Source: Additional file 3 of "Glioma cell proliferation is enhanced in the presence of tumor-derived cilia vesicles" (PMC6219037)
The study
The authors made patient-derived human glioblastoma cell lines that stably carry a GFP-tagged cilium protein, filmed the cilia and the ciliated cells in live, proliferating cultures, and tested whether material from ciliated cultures affects tumour cell growth.

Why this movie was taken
It is part of the basic description of cilia in live tumour cells. The cells are clone D4 of the L0 glioblastoma line, grown attached to a glass-bottom dish at 37 °C and 5% CO2, with no drug treatment stated. Green is Arl13b:GFP (full-length mouse Arl13b, a membrane-bound GTPase found in cilia), which marks primary cilia. Red is the DNA dye DRAQ5, which marks nuclei. It is a single two-colour view from an epifluorescence microscope (40× air objective), one image every 5 min over 23.75 h; no clock is printed. Scale bar 5 µm.

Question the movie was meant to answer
What do the primary cilia of live glioblastoma cells do over about a day in culture, if anything, and how are they placed relative to the cells around them?

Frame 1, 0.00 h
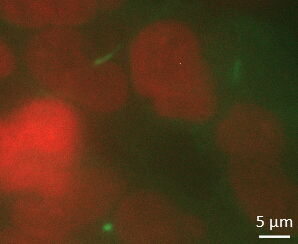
Glioblastoma cells in this proliferating culture carry primary cilia, the single antenna that a cell grows from its mother centriole when it leaves mitosis and normally takes down before dividing again. A microtubule core supports the ciliary membrane, where Arl13b, a lipid-anchored GTPase, helps control membrane traffic and Hedgehog signalling; Arl13b:GFP therefore outlines that membrane. In other cells, cilia can lengthen, shorten, bend or release membrane from their tips, and the movie asks which of these occur in tumour cells over a day.

At the start, two cilia lie roughly in the focal plane: one about 5.5 µm long, slightly curved, in the gap between neighbouring nuclei, and a fainter one of about 3 µm beside a large nucleus. A compact, bright Arl13b:GFP spot near the lower nuclei could be a cilium seen end-on, a very short cilium, or a detached ciliary fragment; one frame cannot decide. The nuclei are crowded and some overlap, so a cilium could easily reach a neighbour. Faint Arl13b:GFP lines, one curving around the large nucleus, probably mark cell borders: in other glioma lines the overexpressed protein also coats the plasma membrane (PMC10571910). They are too incomplete to assign owners yet. Most nuclei are evenly and weakly stained with DRAQ5. One strongly stained, blurred mass probably belongs to cells lying above the layer, perhaps rounded or dying; no mitotic chromosomes are resolved.

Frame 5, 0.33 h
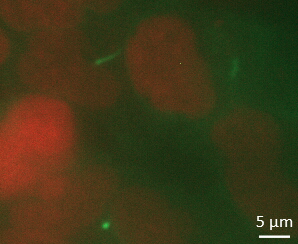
Both cilia persist over these 20 minutes with little net change in length (the longer one stays at about 5–6 µm), so neither shows net growth or disassembly. Their posture does shift. The longer cilium keeps its brighter end nearly fixed while the fainter end swings down a few degrees, mostly in the last 5 minutes, leaving the shaft straighter. The shorter one also tilts and bows slightly. The steadier end is not necessarily the base: the fainter end reaches toward the faint border line around the large nucleus, so either end could be anchored. Primary cilia generally lack the dynein machinery for regular beating, so small shifts like these are probably passive, driven by cortical actin, movement of the cell body or fluid, though a tilt in depth could contribute.

The compact Arl13b:GFP spot stays beside the same nucleus, which argues against a freely drifting fragment but not against one stuck to a cell. The fading of the cilia at about 0.1–0.2 h was lost focus, since nuclei blurred too. DRAQ5 dims in most nuclei together, so it does not indicate chromatin change.

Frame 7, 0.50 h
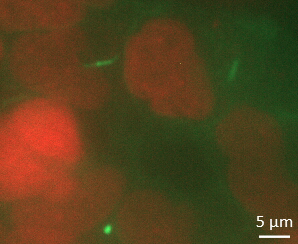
The longer cilium now shows a thin, faint Arl13b:GFP extension, about 2 µm long, beyond its brighter end. The bright end is therefore probably neither base nor tip, only a bright stretch of the shaft. The extension appears within the last 5 minutes, faster than usual axoneme growth in cultured mammalian cells, which takes hours for a few micrometres. A cilium tilting so that a hidden segment comes into focus is the simplest explanation; a thin membrane protrusion from the tip or an overlapping second cilium remains possible. The opposite end shifts back slightly, so overall length changes by only about 1 µm.

The shorter cilium straightens and leans further with little change in length. The compact spot moves less than 1 µm, roughly with the adjacent nucleus, supporting attachment to a cell. Nuclei creep in different directions, so the cells themselves are moving and could passively reorient cilia. DRAQ5 brightens broadly, so no chromatin change is implied.

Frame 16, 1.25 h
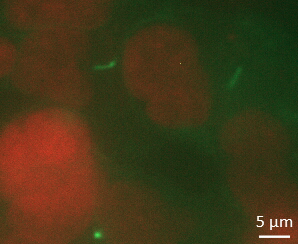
The three cilia-like structures reorient on living, moving cells, and only the longer one might also be shortening. Its visible length falls stepwise from about 6 to 3.6 µm, mostly after 1.0 h. The end near the large nucleus stays almost in place while it bends into a bright hook, and the opposite end draws in. Bending or tilting in depth fits best, since a segment pointing along the optical axis looks short and bright. Real disassembly can run this fast in other cells and is not excluded.

The shorter cilium leans further with its length roughly kept. The compact Arl13b:GFP spot stretches to a rod of about 1.7 µm by 0.84 h, changes angle, then rounds up again, so it is probably a short cilium swivelling between side-on and end-on; a tethered fragment remains possible. It drifts about 2 µm.

Two more Arl13b:GFP structures appear. A thin, sharply curled filament crosses the nucleus at the field edge at 0.75–0.92 h and has a different shape in each image; it could be a very flexible cilium, a membrane tether or a loose fragment. From about 0.7 h a diffuse patch lies over the strongly stained nuclei, perhaps a cilium above the focal plane. These nuclei slide until their outlines merge, which probably means overlap rather than fusion.

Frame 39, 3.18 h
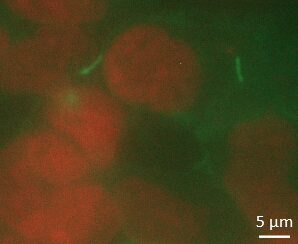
The cilia keep swivelling as crowded cells rearrange, with no lasting loss of length. The longer cilium appears shortest at about 3 µm near 1.9 h, then reaches about 4.5–5 µm by 2.8 h. This recovery strengthens tilting in depth over disassembly, though fast regrowth is not excluded. Its brighter end is now the one away from the large nucleus, so brightness does not mark base or tip. Its other end lies against the faint border line around that nucleus and shifts with it, which fits either an owner or a neighbour that pushes. The other cilium rotates about 40° but returns to about 4 µm.

The compact Arl13b:GFP structure leaves the field after 1.9 h, still bright, so its fate is unknown. The diffuse Arl13b:GFP patch sharpens after about 1.8 h and moves with a strongly stained nucleus; it is probably an out-of-focus cilium, or an internal membrane pool. Thin filaments flick in briefly at the field edge again at 1.3, 1.5 and 2.4 h.

The merged nuclei separate, confirming overlap; their intact outlines weaken my suggestion of dying cells. The large nucleus resolves between 2 and 3 h into what look like two overlapping discs that slide across each other. Its rounder outline near 3.2 h is probably one lying almost over the other, though a single lobed nucleus is not excluded.

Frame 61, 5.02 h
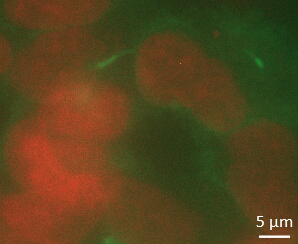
Two cells that had overlapped are probably sliding apart, and the neighbouring cilium shifts with them. The large DRAQ5 outline goes from nearly round to a teardrop by 3.8 h and a bent, two-lobed shape about 22 µm long by 5 h, with a boundary now crossing its waist. The two discs seen earlier sliding off each other explain this better than one nucleus being squeezed; no division is visible.

The longer cilium's nuclear end advances about 4 µm and stays against the Arl13b:GFP border line beside the nucleus, while its far end moves only 2–3 µm. The nuclear end could be the base carried by that cell, or a free end resting against a moving neighbour; without a centriole marker these cannot be separated. Its visible length rises from about 4.5 to 6.5 µm; flattening into focus, drag or real growth could contribute.

The shorter cilium's bright segment passes from one end through the middle to the other between 4.4 and 5.0 h, while total length returns to about 4 µm. Seesaw tilting fits, and so would a local accumulation of membrane travelling along the shaft; disassembly does not. A compact Arl13b:GFP structure enters at the lower edge; it may be the one that left earlier, but continuity is lost.

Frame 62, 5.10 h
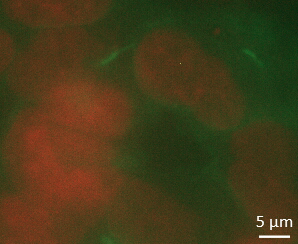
Over these five minutes the cilia change posture while keeping their length, as expected for flexible antennae on moving cells. The shorter cilium stays about 4 µm long with its ends nearly in place, but its brightest Arl13b:GFP segment switches back to the opposite end and its shaft becomes more evenly visible. A seesaw tilt through the focal plane explains this most simply. Redistribution of Arl13b is possible, but ciliary membrane proteins in other cells usually mix within minutes, so a lasting pile-up would need something to hold it.

The longer cilium remains about 6.3 µm long and straightens. Its nuclear end moves just under 1 µm in the same direction as the neighbouring edge of the large nucleus, so the two remain in contact or nearly so; this fits ownership or a push by the neighbour equally well. The two-lobed nuclear outline is unchanged, so the overlapping nuclei have not separated further. DRAQ5 dims across nearly all nuclei together, and Arl13b:GFP dims too, so this is not a chromatin response.

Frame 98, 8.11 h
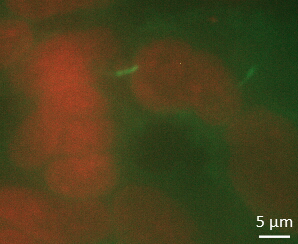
Slow rearrangement of the crowded cells, rather than cilium-driven motion, still seems to set cilium posture. The shorter cilium turns through about 100°, almost always in one direction, while its length returns to about 3.6 µm. Its end away from the large nucleus stays within about 1.5 µm while the other end sweeps about 5 µm toward that nucleus. This makes the steadier end the likelier base, perhaps anchored in a cell whose nucleus lies outside the field. Such a slow, one-way swing is unlike beating; its hooked shape at 7.6 h shows a flexible shaft.

The longer cilium's nuclear end moves about 3.5 µm in the same direction as the large outline, mostly after 7 h, so it stays close to that cell without proving attachment. Its far part is now faint, probably tilted out of focus.

The two overlapping nuclei shift slightly outward, then back, and their joint outline shortens to about 20 µm, so jostling of neighbours fits. The strongly stained nuclei rearrange into a narrower column, with no condensed chromosomes visible. The diffuse Arl13b:GFP patch over them gives way at 7.5–7.9 h to a blurred streak about 8 µm long, as expected if an out-of-focus cilium lies down, although I cannot be sure both are one structure. The compact Arl13b:GFP structure disappears at the lower edge, fate unknown.

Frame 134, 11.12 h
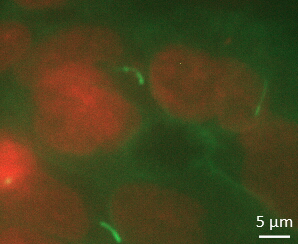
The crowded cells keep shuffling, and the cilia are carried, turned and bent rather than lost. The two nuclei behind the lobed outline now show separate contours, and the right one is dimmer. The longer cilium stays within about 1.5 µm of the left nucleus as it moves, and the shorter one now overlies the right nucleus. One cilium per cell is plausible, but closeness does not prove ownership.

The shorter cilium has measured about 5–6 µm since 9.5 h, and its brighter end still switches within one or two images while the rest of the shaft stays sharp. Tilting probably foreshortened it earlier, though growth is possible; its nuclear-side end travels farther again. The longer cilium spans about 8.5 µm at 9.6 h, bright at its far part and thin toward the nucleus, then curls into a hook. A third cilium, 4–5 µm long, enters beside the lower nucleus from 9.1 h.

A compact, intensely DRAQ5-stained nucleus leaves the cluster and travels over 10 µm in 1.5 h, probably a rounded or dying cell. An Arl13b:GFP spot beside it may be an end-on cilium. Arl13b:GFP lines now form a clear network between cells and around the dark region, where protein at the plasma membrane probably outlines neighbouring borders.

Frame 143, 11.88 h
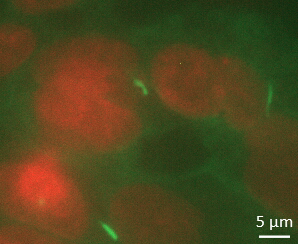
The intensely DRAQ5-stained nucleus travels about 6 µm across the layer, and the Arl13b:GFP spot keeps pace along the same margin. That makes a shared cell likelier than chance overlap, with the spot a cilium seen end-on or a fragment stuck to that cell. The nucleus looks kidney-shaped near 11.6 h and round again by 11.9 h, consistent with tumbling or deforming above the layer. It has not fragmented, which weakens my "dying" label; no chromosome plate is resolved, so division is unsupported too.

The hooked cilium's visible length drops from about 5.5 to 3.2 µm as its brighter segment switches ends and back, probably tilting. A faint tail persists beyond the bright part, on the side away from the right-hand nuclei, so more of the shaft is present than is in focus. Its nuclear-side end slides about 2 µm past a nearly stationary nucleus while a nucleus on the other side advances toward it. That end is therefore unlikely to be anchored in the stationary cell.

The cilium beside the right nucleus keeps roughly 5.5 µm and swings off the nucleus. A deepening notch supports two overlapping nuclei. The lower cilium straightens, without clear loss.

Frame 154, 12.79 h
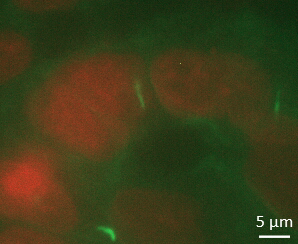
The cilium beside the lower nucleus gives the clearest sign of flexibility so far. It bends from a nearly straight rod into a hook by 12.2 h and stays hooked, though its angle varies. Its contour remains about 3.7–4 µm, so this is mainly bending without shortening. One end holds within about 0.5 µm, making it the likelier base. A neighbouring cell or fluid drag probably bends the shaft; active axonemal bending is not excluded.

The central cilium lengthens from about 3.2 to 4.5 µm and straightens, mostly after 12.5 h. Its newly visible part first appears faint, favouring tilting back into focus over growth. It now overlies the left nucleus's margin, so ownership remains open. The right-hand cilium keeps about 5 µm, but its brighter segment switches ends again.

The intensely DRAQ5-stained nucleus travels about 3 µm without fragmenting. Its Arl13b:GFP spot stays near the margin but fades after 12.2 h, more likely defocused than lost. Membrane-like Arl13b:GFP lines shift around the dark region, suggesting its bordering cells are rearranging.

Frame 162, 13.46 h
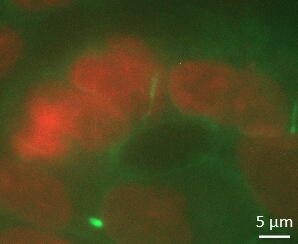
The crowd of cells moves partly as a unit and carries its cilia with it. The right-hand nuclei and their neighbouring cilium shift together by about 3 µm, and the central cilium keeps pace while turning roughly 25° in the gap between nuclei. Its visible length rises from about 4.5 to 7.5 µm as a thin, curved lower end appears beyond the bright segment and a faint upper end persists. Returning focus could explain this, since about 8 µm was visible earlier; growth this fast is less likely.

The lower cilium straightens out of its hook, then shrinks from about 3.7 to 2.5 µm while becoming thicker and brighter, as expected if it is turning toward end-on. It moves with the adjacent nucleus, supporting ownership.

The intensely DRAQ5-stained nucleus travels about 10 µm, mostly after 12.9 h, and becomes two-lobed by 13.4 h. Deformation, or a second nucleus overlapping it, fits better than mitosis without resolved chromosomes. Its Arl13b:GFP spot is faint but still follows the trailing margin until 13.38 h, strengthening a shared cell, and drops below view by 13.46 h. The large left nucleus now shows internal boundaries, so I was probably treating overlapping nuclei as one.

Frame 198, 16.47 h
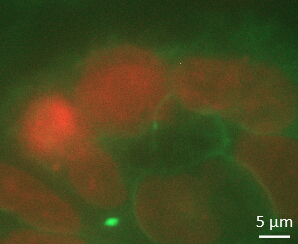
The cells pull apart and re-pack, and the central cilium is revealed as one long antenna whose Arl13b:GFP-rich part moves toward its free end. The whole shaft traces about 10–12 µm. Its upper end stays at the junction between the left cluster and the right-hand nuclei, where a fine shaft meets the border lines; its lower end pokes into the dark gap. The fine part bends together with the bright part between images, so it is cilium rather than border. The bright segment slides down the shaft between 13.5 and 13.8 h, and by 15.8 h splits into two foci, one about 6.5 µm from the upper end and one drawing toward the tip. Moving membrane swellings would do this, though a kink along the optical axis can also look bright. At 16.47 h only the outer focus dims, probably briefly tilted out of focus.

A nucleus emerges from under the left cluster and moves several micrometres toward the lower cilium, fastest after 16 h, confirming overlap. The lower cilium stays 2.5–3 µm long and changes angle, but the nucleus I paired it with moves away. The cilium lies outside an Arl13b:GFP line that probably marks that cell's membrane, weakening the ownership I proposed.

The right-hand cilium turns in one direction through almost a half-turn between 13.6 and 15.6 h, then leaves at the field edge; its fate is unknown.

The intensely DRAQ5-stained nucleus alternates between round and two-lobed without separating, arguing against division.

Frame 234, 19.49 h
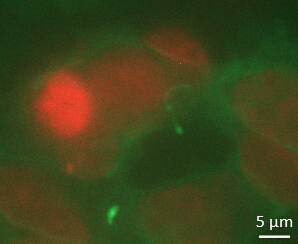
The central cilium behaves like a flexible antenna attached at its upper end. From there the shaft runs 11–13 µm by its curved path, past a faint Arl13b:GFP focus 6–7 µm along, to a bright bulb near the free end. The focus holds its place on the shaft, and the outer part swings around it through more than 90°, by up to about 70° in five minutes, moving its end about 2.3 µm per image on average. Reversals occur in most images and one swing hardly predicts the next, so this is fluctuation faster than 5 min sampling rather than a visible rhythm. The nearby cells move much less, which weakens my view that crowding alone sets posture. Fluid motion or cortical actin could contribute; under flow, other primary cilia bend smoothly, rotate at the base or deflect as if hinged (PMC3555858).

The right-hand nuclei draw away by about 10 µm, while the cilium's attached end shifts only about 3 µm and stays beside the left cluster. The likelier owner is therefore a cluster cell, not the large nucleus this cilium long touched.

The lower cilium turns about 45° and moves little while the nucleus approaching it retreats about 5 µm, arguing that this cell does not own it.

A nucleus emerges from the left cluster by 19.5 h, probably uncovered as cells rearrange. The intensely DRAQ5-stained nucleus becomes a smooth, brighter oval, again against division. A nearby DRAQ5 speck, about 1 µm wide, might be a micronucleus or DNA debris.

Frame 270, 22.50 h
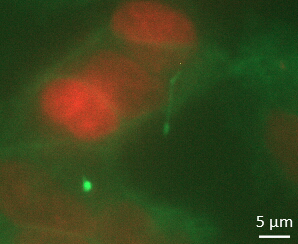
The central cilium stays on the cell at the cluster's edge while its membrane accumulations shift along it. The mid-shaft Arl13b:GFP focus vanishes between 19.82 and 19.90 h as a new one appears about 1.5 µm from the attached end, later wandering to 1.5–4.5 µm. The bulb near the free end becomes larger and brighter around 20.8–21.3 h, and at 21.9–22.2 h sits 2–4 µm short of the end with a thin tail beyond it. These look like mobile membrane swellings rather than a fixed tip structure, although tilting can also redistribute brightness. In other glioma lines, extra Arl13b lengthens cilia and is linked to tip accumulation and excision (PMC10571910), but the bulb stays attached here. A faint ring about 2 µm wide in the gap at 21.5 h resembles blebs on the facing cell border and need not come from the cilium.

The shaft folds into a hairpin from about 20.3 to 22.1 h, then opens to about 10 µm, its free end sweeping through roughly 90° and reversing repeatedly. Cells draw back from the dark region meanwhile, so crowding cannot be the sole cause.

The lower cilium bends, straightens, drifts about 6 µm and, after 21.5 h, becomes a compact, intense spot with a faint tail. Its total Arl13b:GFP signal does not fall, so turning end-on fits better than disassembly.

The intensely DRAQ5-stained nucleus broadens and dims, probably flattening, with a second nucleus overlapping it. The DRAQ5 speck wanders away from its neighbouring nucleus, favouring debris over a micronucleus.

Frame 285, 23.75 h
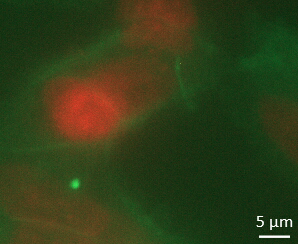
The central cilium is still a flexible antenna, about 9–11 µm along its path, so a day in culture ends without clear evidence that these tumour cells have taken down a cilium that stayed in view. Its free end swings back and forth across about 50° in most five-minute steps, moving nearly 4 µm each time on average, without a repeatable rhythm at this sampling. The attached end also wanders by several micrometres, so the base probably moves with the cell surface. It lies inside the cluster cell's Arl13b:GFP border while the free end reaches over the cell-free gap. The tip bulb dims at 23.2 h and recovers by 23.33 h, and again fades at 23.58 h and returns at 23.67 h, so these are flickers of focus or tilt rather than loss. It is faint in the last image, where release cannot be excluded, but no separate vesicle appears.

The lower cilium stays within about 2.5 µm, changing between a short, tailed rod and a round spot. Its summed Arl13b:GFP signal remains in the range it had as a 3.5–4 µm rod, so an end-on posture still explains its two compact hours better than partial shortening.

The intensely DRAQ5-stained nucleus slides over its dimmer neighbour, with a faint Arl13b:GFP line across them that is probably a cell border. This supports two overlapping cells, not division.

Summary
Primary cilia on these glioblastoma cells are flexible, membrane-covered antennae, presumably anchored by mother centrioles that move with the cell. The central cilium showed about 5.5 µm at 0 h, only about 3 µm near 1.9 h and about 4.5 µm by 3.2 h; this recovery favours tilting through focus over disassembly. It spanned about 8.5 µm at 9.6 h, was hooked at 11.1 h, and from about 14 h was visible as a 10–12 µm shaft attached beside the left cluster, its free end in the dark gap. That end swung and reversed repeatedly between 16.5 and 23.75 h, while Arl13b:GFP-rich swellings shifted along the shaft. The right-hand cilium turned about 100° between 5 and 8 h and almost a half-turn between 13.6 and 15.6 h, then left at the field edge. The lower cilium, in view from 9.1 h, bent, straightened and was a compact Arl13b:GFP spot at 23.75 h, without losing signal. Meanwhile, crowded cells slid past and over one another, then drew back from the dark region, probably a cell-free gap. No division, clear cilium loss in view, or vesicle release was seen.

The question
Partly answered. Cilia persist for many hours while bending, tilting, turning and changing visible length. The 0, 3.18, 11.12, 13.46 and 23.75 h frames show this for the central cilium, which can be followed throughout. Faint Arl13b:GFP borders and nuclei place cilia between cells, over nuclear margins and, late on, reaching over the gap. The central cilium lay against the large nucleus for hours, yet stayed with the left cluster when that nucleus withdrew, so a cluster cell is its likelier owner and closeness alone is a poor guide. Contact and ownership remain unproven without a centriole marker. The central and right-hand cilia look longer later; growth or better focus could explain this, and a single focal plane cannot separate them. Five-minute intervals could miss shedding.

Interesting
1. The central cilium swings more than nearby cells move, with little memory from one image to the next (16.5–23.75 h). Fluid motion, cortical actin moving its base, or active axonemal bending could drive this. I am confident of the swinging, not its cause. Fast 3D imaging with a centriole marker, controlled flow and actin or myosin inhibitors would separate these.

2. Bright Arl13b:GFP foci on the central cilium slide, split and relocate (13.5–22.2 h), perhaps as mobile membrane swellings that can precede tip release. In another recording of this clone a tip bulb separates and disappears; here the bulb stays attached in almost every image. Excess Arl13b may promote such changes, since it lengthens glioma cilia (PMC10571910). Confidence is moderate that they move and low about their nature. A membrane dye with an axoneme marker, in 3D and at lower Arl13b:GFP expression, would test this.

3. No visible nucleus divides in a day, although the culture is described as proliferating. In another DRAQ5-stained recording of this clone a cell completes mitosis with clearly resolved chromosomes, so the dye does not block division outright. Ciliated cells may be quiescent, the field may be too small, or dye and light may slow cycling, as another far-red DNA dye can (PMC5962532). Confidence is low. A cell-cycle reporter, with and without DRAQ5 across many fields, would test this.

